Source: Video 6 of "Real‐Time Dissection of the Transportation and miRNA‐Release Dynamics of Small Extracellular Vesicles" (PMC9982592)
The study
The authors label small extracellular vesicles from human oral cancer cells (CAL27) with quantum dots, add them to cultured human umbilical vein endothelial cells (HUVECs), and follow individual vesicles in the live recipient cells by spinning-disk confocal microscopy.

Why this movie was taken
It belongs to the part of the study asking about the fate of vesicles in the region near the nucleus. Red is a tumour-cell vesicle, its membrane biotinylated and bound to streptavidin quantum dots (QD 705). Green is LysoTracker Green, which marks acidic endosomes. Yellow is where red and green signals overlap in the image. No inhibitor is described for this movie. Single panel, a close-up of a small part of one cell; the nucleus and cell outline are not labelled. 303 frames; no clock or scale bar is visible in the first and last frames, and the frame interval is not stated for this movie.

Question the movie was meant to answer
How does the vesicle move relative to the acidic endosomes around it, and does their spatial relationship change over time?

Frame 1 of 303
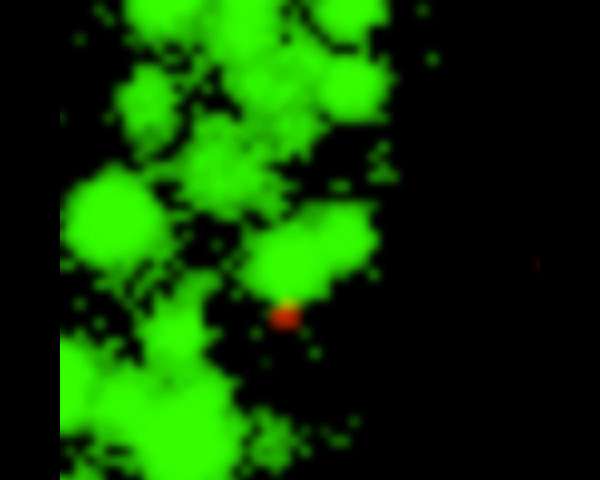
The endothelial cell has taken up a tumour-cell vesicle, and the question is whether it delivers that cargo to its acidic, degradative compartments. In other cells, small vesicles usually enter by endocytosis and travel in endosomes, which dynein carries along microtubules toward the nucleus. On the way, V-ATPase pumps protons into the lumen, and the endosomes mature and exchange content or fuse with lysosomes. LysoTracker is a weak base that becomes protonated and trapped wherever the pH is low, so it reports acidic late endosomes and endolysosomes. It misses mildly acidic carriers, and also the storage lysosomes that in other cells can be near neutral (PMC5026700). The quantum dot marks the vesicle's biotinylated membrane proteins; it cannot show whether the vesicle is still intact.

Here the cell holds a crowded population of acidic organelles, some round and separate, others packed so closely that their saturated signals merge and look larger than they are. The vesicle sits against the edge of one bright, two-lobed compartment, probably two adjoining endosomes, and overlaps LysoTracker only in a thin strip at the contact. Most of the vesicle signal therefore lies outside detectable acid. It may be in a weakly acidic carrier docked at that endosome, or merely passing by; overlap at this resolution cannot prove it is inside. Whether the two stay together as they move should help separate these possibilities.

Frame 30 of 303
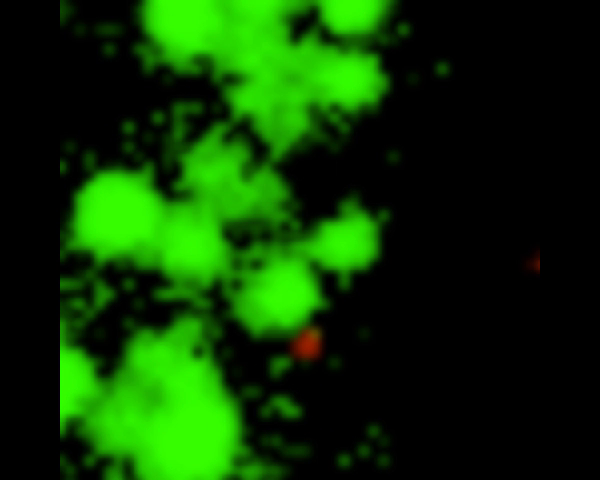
The vesicle stays with one acidic endosome without clearly entering it, which makes a chance passing contact less likely. It overlaps LysoTracker most in frames 2–6 and 8–11, when about half or more of the vesicle signal is often covered. It then shifts along the endosome's rim; overlap almost vanishes by frame 13, flickers back weakly until frame 24, and is absent from frame 25. Yet when this endosome moves away from its smaller neighbour, mostly after frame 20, the vesicle moves the same way and keeps roughly the same distance. The separation also supports the earlier reading of the two-lobed compartment as two adjoining endosomes.

The vesicle's carrier is probably tethered to the endosome or riding the same microtubule; shared cytoplasmic flow is less likely, because neighbouring organelles move differently. The smaller neighbour barely moves, while another acidic endosome travels past the large round one and then slows, as expected of motor-driven transport. The brief overlap could be a transient contact or just a change in depth, so it is not evidence of fusion.

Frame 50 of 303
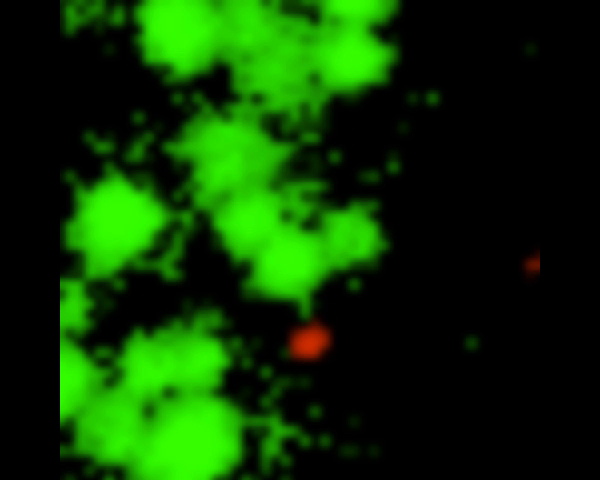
The vesicle and its endosome now part, so the earlier evidence for a stable tether or shared carrier weakens. The endosome reverses toward its smaller neighbour in two steps, around frames 37–40 and 47–50, while the vesicle edges the other way until about frame 40 and then drifts only slightly back. A clear gap opens between them. Reversals like this are typical of endosomes pulled by both dynein and kinesin; the vesicle's carrier probably did not share that pull, though a long, slack link remains possible.

The acidic organelles meanwhile regroup. The endosome that had stopped beside the large round one leaves it, mostly after frame 40, and by frame 50 abuts the endosome the vesicle had accompanied. Both stay distinguishable, so this shows contact, not fusion.

The vesicle carries only faint, inconstant LysoTracker overlap, gone at frame 50, giving no sign of lasting acidification. A thin LysoTracker extension toward it appears only at frame 50, and could be a tubule or noise.

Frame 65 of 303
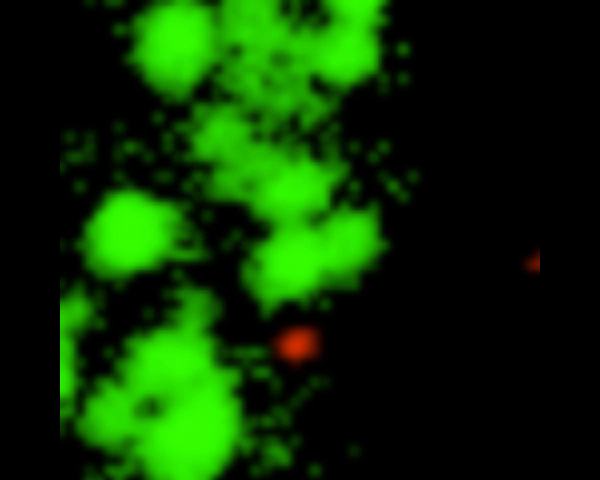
The vesicle stays outside the acidic compartments and mostly dwells in place: it edges a little farther from its former companion until about frames 55–57, then drifts partly back by frame 63, while that endosome hardly moves. Such small excursions suggest a carrier that is paused or confined, perhaps by cytoskeleton or crowded organelles, rather than on a sustained motor run. Specks of LysoTracker overlap come and go from frame 57, are clearest at 61, and are gone at 62–63, so lasting acidification still has no support. The thin extension toward the vesicle was gone by frame 53, which favours noise or a very brief tubule.

The acidic organelles are busier. The endosome that abutted the companion apparently slides around it between frames 57 and 63, remaining distinguishable, which again argues against complete fusion. Beside the large round endosome, a dimmer acidic body joins its edge by frame 53 and separates by 63. This could be a touch-and-part contact, in which endosomes elsewhere can exchange content, or a tubule pinching off; LysoTracker alone cannot tell.

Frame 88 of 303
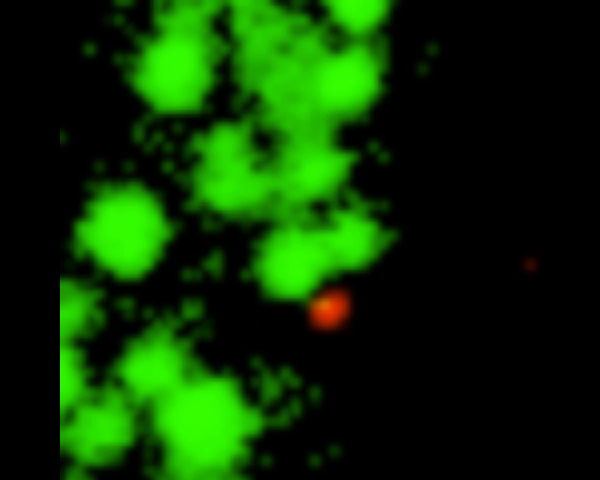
The vesicle's carrier leaves its dwell and returns to the acidic endosome nearest it, apparently its former companion. It first slides sideways until about frame 73, closes in by frame 80, pauses, then makes contact by frame 88. The endosome barely moves, and other acidic organelles drift the opposite way, so the approach belongs to the carrier and not to shared flow. A step-pause-step approach fits short motor runs, though confined diffusion could also produce it. Returning to the same endosome makes repeated docking, or a loose tether, more plausible again.

Flecks of LysoTracker overlap recur from frame 77, before contact, but switch sides of the vesicle, so they do not yet show steady acidification. At frame 88 the overlap lies near the endosome, as expected for edge-to-edge contact; most of the vesicle remains outside.

Meanwhile, the clustered acidic compartment below separates into distinct bodies, mostly after frame 77. It was therefore probably several touching organelles, not one fused compartment, though fission is possible.

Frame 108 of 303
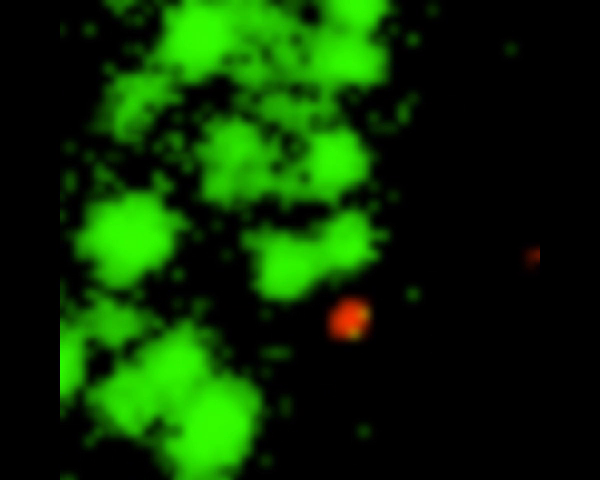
The vesicle's carrier touches the acidic endosome again and then lets go, so this looks like another touch-and-part visit rather than delivery. It stays against the endosome through frame 91, wavers outward and back by about frame 99, then mostly slides sideways toward the adjoining second endosome. By frame 108 it is clear of both. The endosomes shift much less, so the carrier makes most of this move. A short motor run or diffusion around a loose attachment could explain both the parting and its staying nearby; the renewed gap argues against tight docking.

LysoTracker flecks cover up to about a third of the vesicle signal at frames 93–94, vanish at 97–98, then return on changing sides, including the far side at frame 108. They are only a little stronger than the specks at other places equally far from the endosomes, so they do not show lasting acidification.

Farther away, a bright acidic organelle stretches at frame 101, and by frame 105 its bright part has advanced, leaving a dimmer body behind. Motor pulling may have driven fission, or two overlapping organelles may simply have separated.

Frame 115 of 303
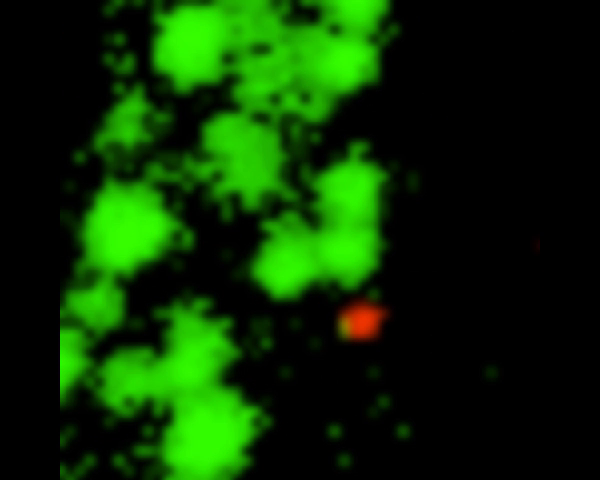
The cell's acidic endosomes gather beside the vesicle, but the vesicle's carrier remains outside them. A third bright endosome, previously linked by faint signal to a dimmer body, makes a brief, thin bridge to the second endosome at frame 111. It then advances quickly between frames 113 and 115 and ends broadly abutting it. The second endosome shifts slightly the same way, while the vesicle's former companion stays nearly still, so directed motor pulling, probably along a shared track, is more likely than bulk flow. The two bodies remain distinguishable, which supports docking but not full fusion.

The second endosome's shift narrows its gap to the vesicle slightly, while the carrier drifts mostly sideways after frame 111. LysoTracker overlap vanishes at frame 109, shows only faintly inside the vesicle signal at 113–114, and returns to the edge by 115. It is weaker than the flecks seen during the last contact, so it gives no sign of acidification.

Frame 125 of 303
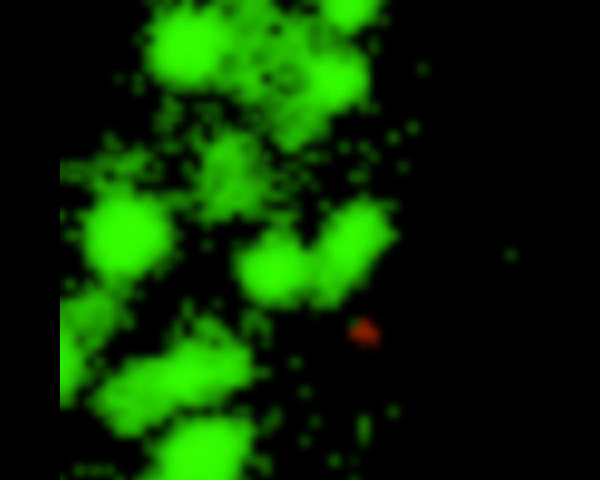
The two acidic endosomes that had docked beside the vesicle now look like one organelle. The boundary between the second and third endosomes disappears by frame 117 and does not return. By frame 125 they form a single tilted body, shorter than the pair was. This is the strongest candidate for fusion so far, which elsewhere follows tethering and SNARE pairing, but one endosome sliding over the other could look the same. The former companion stays separate: its junction with this body is broad at frame 120, then narrows as it edges away.

The vesicle's carrier backs away from them until about frame 120, then returns partway by frame 122 and lingers, still outside acid. This again fits a loose tether or confined diffusion. The quantum-dot signal dims and briefly shows two lobes at frame 120; blinking, a depth change or fast motion could explain this, so it is not evidence that the vesicle split. LysoTracker flecks still change position and vanish at frames 117 and 123, so lasting acidification remains unsupported.

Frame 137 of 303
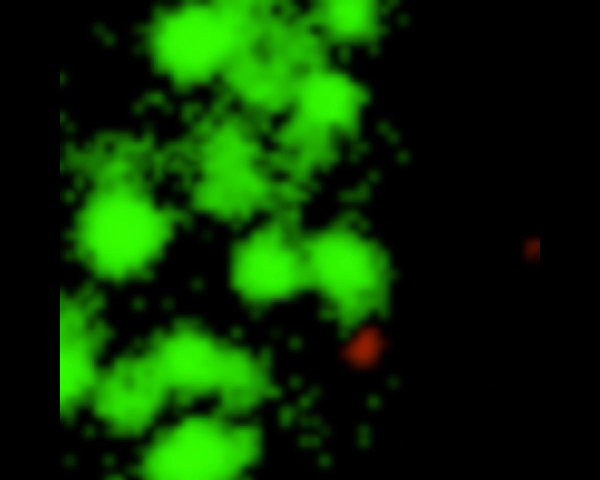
The merged-looking acidic endosome now reaches toward the vesicle, and the two shift together, which again favours a loose tether or shared track. The vesicle's carrier stays nearly in place until frame 135. By frame 137 it has moved the same way as this endosome, while the former companion barely moves, so bulk flow is unlikely. The endosome has become rounder, with a dimmer LysoTracker extension almost touching the vesicle. Rounding fits relaxation after fusion, but the extension could be a tubule or a second, partly overlapped organelle, so fusion remains unproven.

The quantum-dot signal almost disappears at frame 131 and returns nearby at 133. This is probably blinking, expected if the vesicle carries only one or a few dots, though a depth change is possible. LysoTracker overlaps the centre of the vesicle signal at frame 135 but is gone at 137, so lasting acidification is still unsupported.

A second quantum-dot spot, which has flickered at the edge of the field since the first frames, returns around frame 128 after about ten dark frames. Its comings and goings suggest blinking or drift across the edge; it is probably another vesicle, though a free dot is possible.

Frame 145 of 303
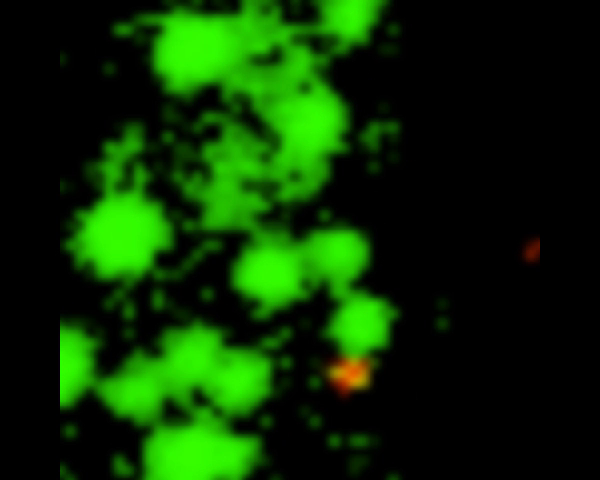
The merged-looking acidic endosome separates into two, and the vesicle's carrier now contacts the half that moved toward it. The endosome stretches at frames 138–140, shows a clear waist at 141, and by 145 keeps only a thin neck of signal between two round bodies. One stays beside the former companion while the other advances, as expected if a motor pulls it along a track. The earlier fusion reading is therefore weaker: two overlapping endosomes probably slid apart, though fusion followed by fission remains possible.

The vesicle edges the same way, more slowly, so the gap closes, with contact from about frame 141. LysoTracker overlap appears as a speck at frame 140, persists, and by 144–145 spreads across half or more of the vesicle signal, including its far side. This is the strongest overlap since the opening contact of frames 2–11, and unlike that edge strip it reaches across the vesicle, so acid in or around the carrier becomes a real possibility. Content exchange at the contact or the carrier's own acidification could explain it, but so could an endosome tubule, blur or a depth change.

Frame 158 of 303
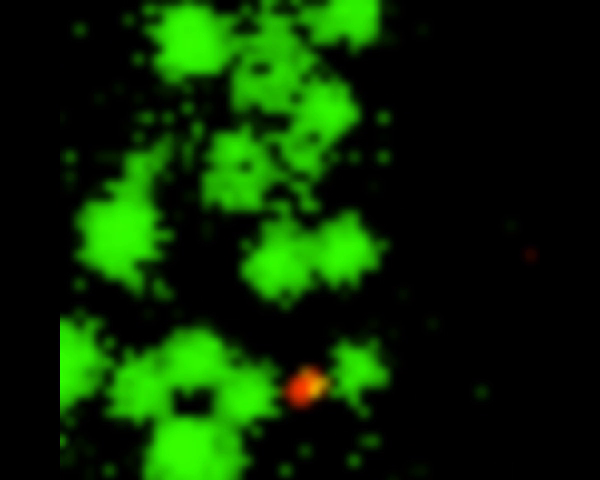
The acidic endosome pulls free of its partner and travels on, but the vesicle's carrier slips off it, so this looks like another touch-and-part visit. The endosome slows while a thin, inconstant link still joins it to the stationary one. That link is last clear at frame 151 and gone by 154, and the endosome speeds up again from about 152. A tubule or tether resisting a motor would give this slow-then-fast pattern, though two overlapping organelles simply separating would look similar.

The carrier speeds up at about the same time but heads mostly sideways, so the endosome passes from one flank of it to another and a small gap opens around frames 156–157. Shared pull or a nudge is possible; rigid co-transport is unlikely. By frame 158 the carrier lies close to a different acidic cluster, without clear contact.

LysoTracker overlap shrinks to the contact side by frames 147–151, nearly vanishes at 153–154, then changes sides. This weakens the earlier hint of acidification: that overlap was probably blur or brief contact, not lasting acid in the carrier.

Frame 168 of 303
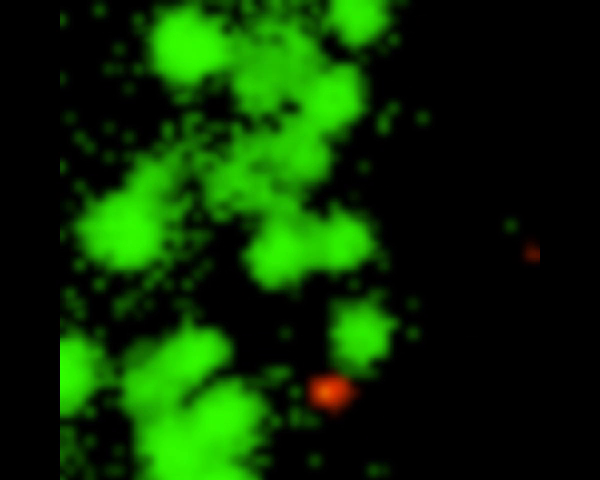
The vesicle's carrier touches the freed acidic endosome twice more, but still shows no sign of delivering its cargo. Contact is visible at frames 160–161, is lost at 163 and returns at 165–167, with LysoTracker overlap mainly on the side facing the endosome. At frame 168 only a faint central fleck remains, so this again looks like edge contact or blur, not lasting acidification.

The endosome first creeps back toward its former partner, then jumps that way between frames 166 and 168. Such a reversal fits a switch between opposing motors, or recoil of an unseen tether. In the same interval the carrier speeds up, but mostly sideways, away from the neighbouring acidic cluster and around the endosome's flank. The endosome outruns it, and their centres end roughly a third farther apart, with a visible gap. Independent motor steps explain this as well as pivoting on a long, slack tether. The former partner and companion hardly move, which argues against bulk flow.

The neighbouring cluster rearranges and, by frame 168, a cleft divides part of it, supporting several jostling organelles rather than one fused compartment.

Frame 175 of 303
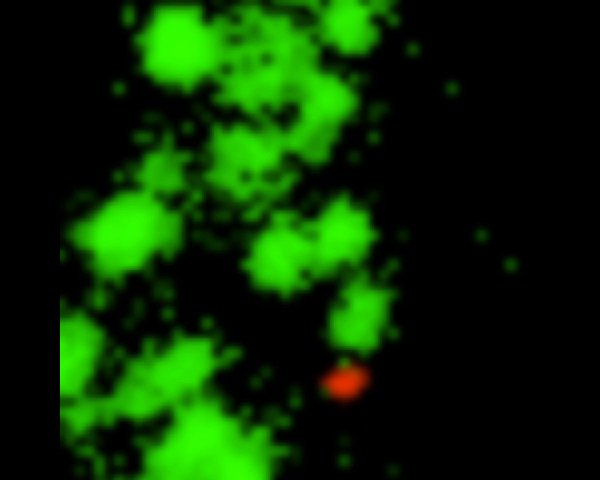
The vesicle's carrier now trails the freed acidic endosome as it moves back toward its former partner, which strengthens the case for a loose tether or shared track. The carrier first slides sideways around the endosome until about frame 170. From frame 171 the endosome creeps toward the partner, and the carrier follows with its spacing nearly unchanged. The former companion drifts slightly the other way, so bulk flow is unlikely. The endosome tapers toward the vesicle at frames 170–171, perhaps stretched by a tether or forming a short tubule, and nearly reaches its partner by 175.

Delivery still has no support: the LysoTracker fleck within the vesicle signal is gone at frame 170, and only edge specks appear at 175. The carrier is therefore probably not detectably acidic, though faint acid could be missed.

In the neighbouring cluster, the cleft widens after frame 171 as two bodies part, again consistent with separate organelles. The second quantum-dot spot fades and returns, probably through blinking or leaving the field.

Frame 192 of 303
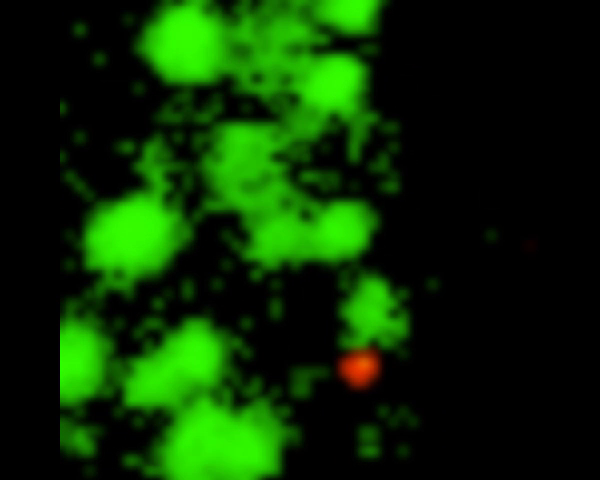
The freed acidic endosome reaches its former partner, then turns back and meets the vesicle's carrier, so it still shuttles rather than settling. A dim, narrow bridge of LysoTracker joins it to the stationary partner at frames 176–178 and thins by 182 as it retreats, mostly between frames 181 and 183; it then touches the carrier through about frame 188. The carrier, which had been creeping the same way until frame 181, stalls and edges sideways by 186; both then return together to frame 192, slightly farther apart. Opposing motors acting on the endosome could explain the reversal, and a tether or a push at contact could explain the linked movement.

LysoTracker flecks recur within the vesicle signal, but at frames 183–186 the brightest lies on the far side from the endosome, nearly vanishes at 189, and is faint near the centre at 192. That pattern does not fit steady transfer through the contact, and acidification remains unproven.

The former companion and the partner stay joined but narrow to a neck around frames 181–182, broaden again by 189, and the companion then shifts toward a dimmer acidic body by 192. This fits repeated contact; fusion cannot be told from overlap.

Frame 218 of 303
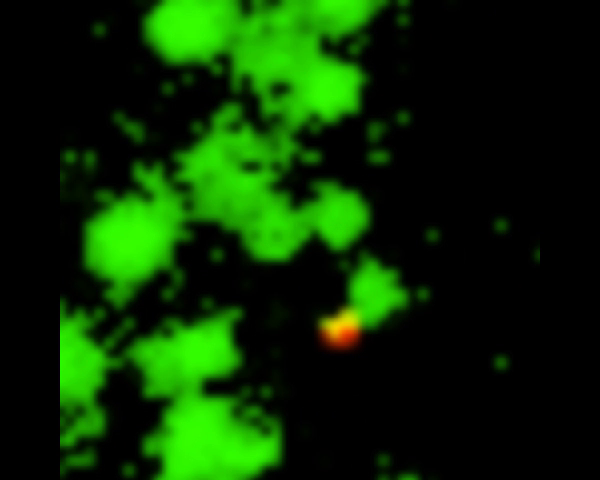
The vesicle's carrier regains contact with the freed acidic endosome, now with some of the strongest LysoTracker overlap since the spread at frames 144–145. The endosome first stretches toward its former partner, with a narrow bridge of signal at frame 194, then rounds up and leaves a clear gap from the carrier by 199–201. The carrier creeps after it through 209, then steps quickly and mostly sideways, reaching its flank by 214. The endosome barely moves during that step, so a short motor run or a pivot on a loose tether is likelier than being dragged.

Overlap is absent at frames 201–205, speckled at 209–211, bright on the far side at 214, and across the endosome-facing half by 218. At these frames the endosome shows almost no LysoTracker at the same distance on most other sides, so simple blur from it explains this poorly. A small acidic body beside the carrier, acidification within it, or a tubule reaching it is more likely. Its changing position still leaves delivery unproven.

The former companion leaves the dimmer acidic body by 196 and broadly rejoins it at 214–218, while its link to the partner nearly breaks at 211. This again fits repeated contact, without establishing fusion.

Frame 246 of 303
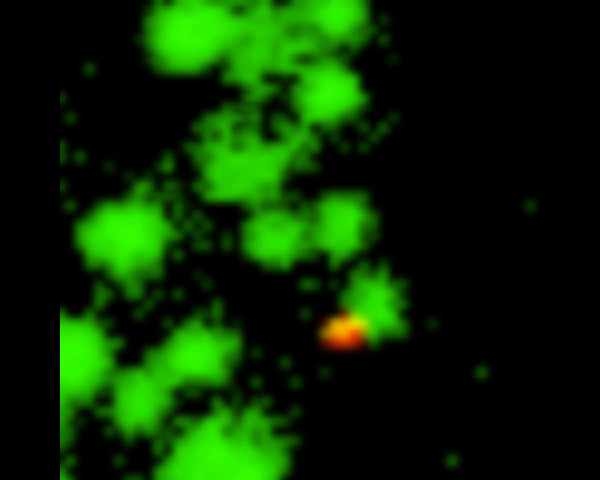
The freed acidic endosome shuttles to its former partner twice, and the vesicle's carrier stays at or very near its rim throughout, which supports a loose attachment without proving one. The endosome moves toward the partner and joins it at frames 223–228, most broadly at 225–226, withdraws by 231, then stretches and rejoins it at 239–241 and 243–244 before parting again by 246. The carrier shifts the same way by a small amount, far less than the endosome's quickest moves, and swings partly around its rim. Contact thins to almost nothing at frames 224 and 236–239, so a slack tether, crowding or a shared track would all fit. The partner stays nearly still; part of the later return may be shared drift, since several neighbours shift slightly too.

LysoTracker overlap still varies: it is mixed, with far-edge flecks, at frames 227–232, nearly absent at 236–239, and broad on the endosome-facing side from 243 to 246. Repeated contact is therefore better supported than cargo delivery.

Elsewhere, a two-part acidic compartment broadly bridges to a large neighbour at frame 232 and is clear of it by 237. Its dimmer part then rounds up on a narrow neck, as separating organelles or fission would look. The former companion also parts from the dimmer body, again favouring reversible contact.

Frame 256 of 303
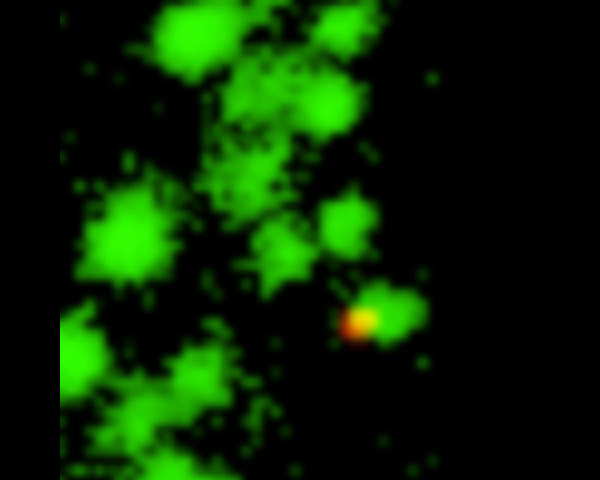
The vesicle's carrier settles more closely against the freed acidic endosome as both move away from its former partner, which further favours docking or a tether. The carrier first edges inward until about frame 251 while the endosome swings around it, then both move outward by 253–254. The partner barely shifts and several other organelles move differently, so bulk flow is unlikely; a shared track or a flexible attachment could explain the linked motion.

LysoTracker covers almost all of the vesicle signal at frame 250, falls to about half by 252, then recovers at 253 and again spans nearly all of it at 254, when the two lie closest. By 256 it is strong but again on the endosome-facing side. This dependence on proximity fits contact or blur better than stable acid within the carrier, although the start of content exchange is possible.

The former companion shifts away from the partner and meets the dimmer acidic body again. The neck between the two lower bodies thins, then broadens by 256, so fission was not complete.

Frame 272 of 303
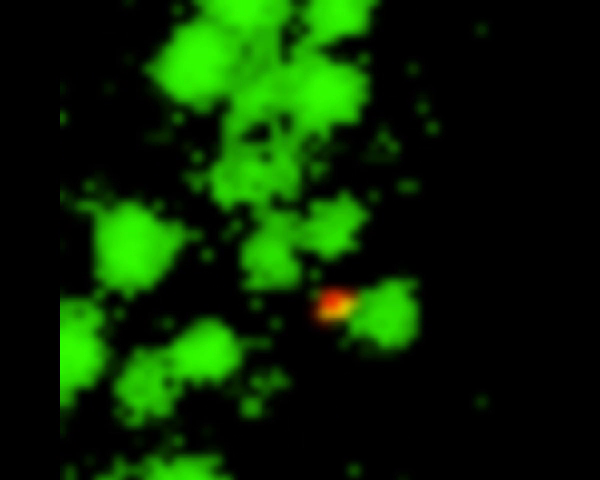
The vesicle's carrier pivots on the freed acidic endosome, then swings outward, so the docking looks flexible rather than a step into the endosome. Until about frame 267 the endosome creeps toward its former partner and extends a short projection that nearly reaches it, while the carrier slides the other way around its rim. Both then reverse: the endosome falls back, and the carrier makes its largest jump between frames 269 and 272. Opposite motion at a maintained contact suggests rotation about a loose tether, possibly driven by motors pulling on each body; rigid co-transport is unlikely. By frame 272 they touch only at their edges.

LysoTracker overlap stays on the endosome-facing side, shrinks at frame 267, broadens at 269, and is small at 272. This again favours contact or blur over stable acid in the carrier, so delivery remains unproven.

Farther away, the acidic organelles gather: a large endosome moves in and abuts a dimmer body from about frame 264, and strands then bridge that body to the next one. This supports clustering, but cannot establish fusion.

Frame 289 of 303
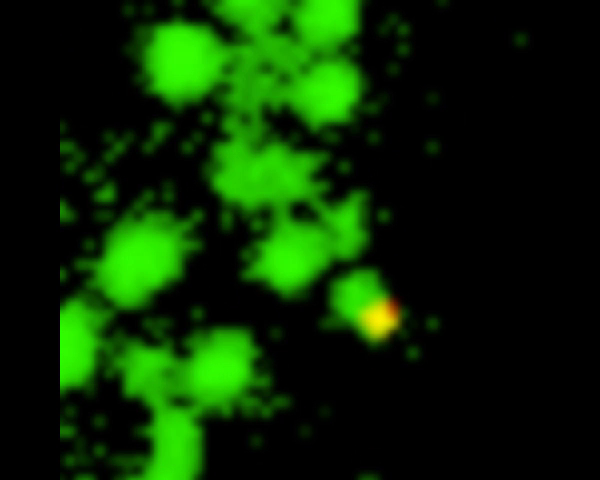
The vesicle's carrier swings roughly half a turn around the freed acidic endosome and overlaps it more deeply than in most earlier contacts. The two are only edge to edge at frame 275, with almost no LysoTracker overlap, then shift together by 278. The carrier closes in by 281, passes along the endosome's rim by 283 and reaches its outward flank by 286–289, while the endosome shifts the opposite way. This exchange of sides again suggests rotation about a flexible tether, perhaps with motors pulling on both bodies.

LysoTracker overlap is broad at 281–283, drops sharply at 284, and returns at 285. From 287 to 289 it covers essentially the whole vesicle signal, although the two centres lie no closer than during the partial overlap at 283, and about as far apart as at 284. Proximity blur alone now explains it less easily. Content exchange or acidification is more plausible, but one body lying above the other could look similar.

The endosome briefly touches its acidic neighbours at 286–288. Elsewhere, an elongated acidic organelle extends in and meets the lower pair, probably by motor pulling; contact does not show fusion.

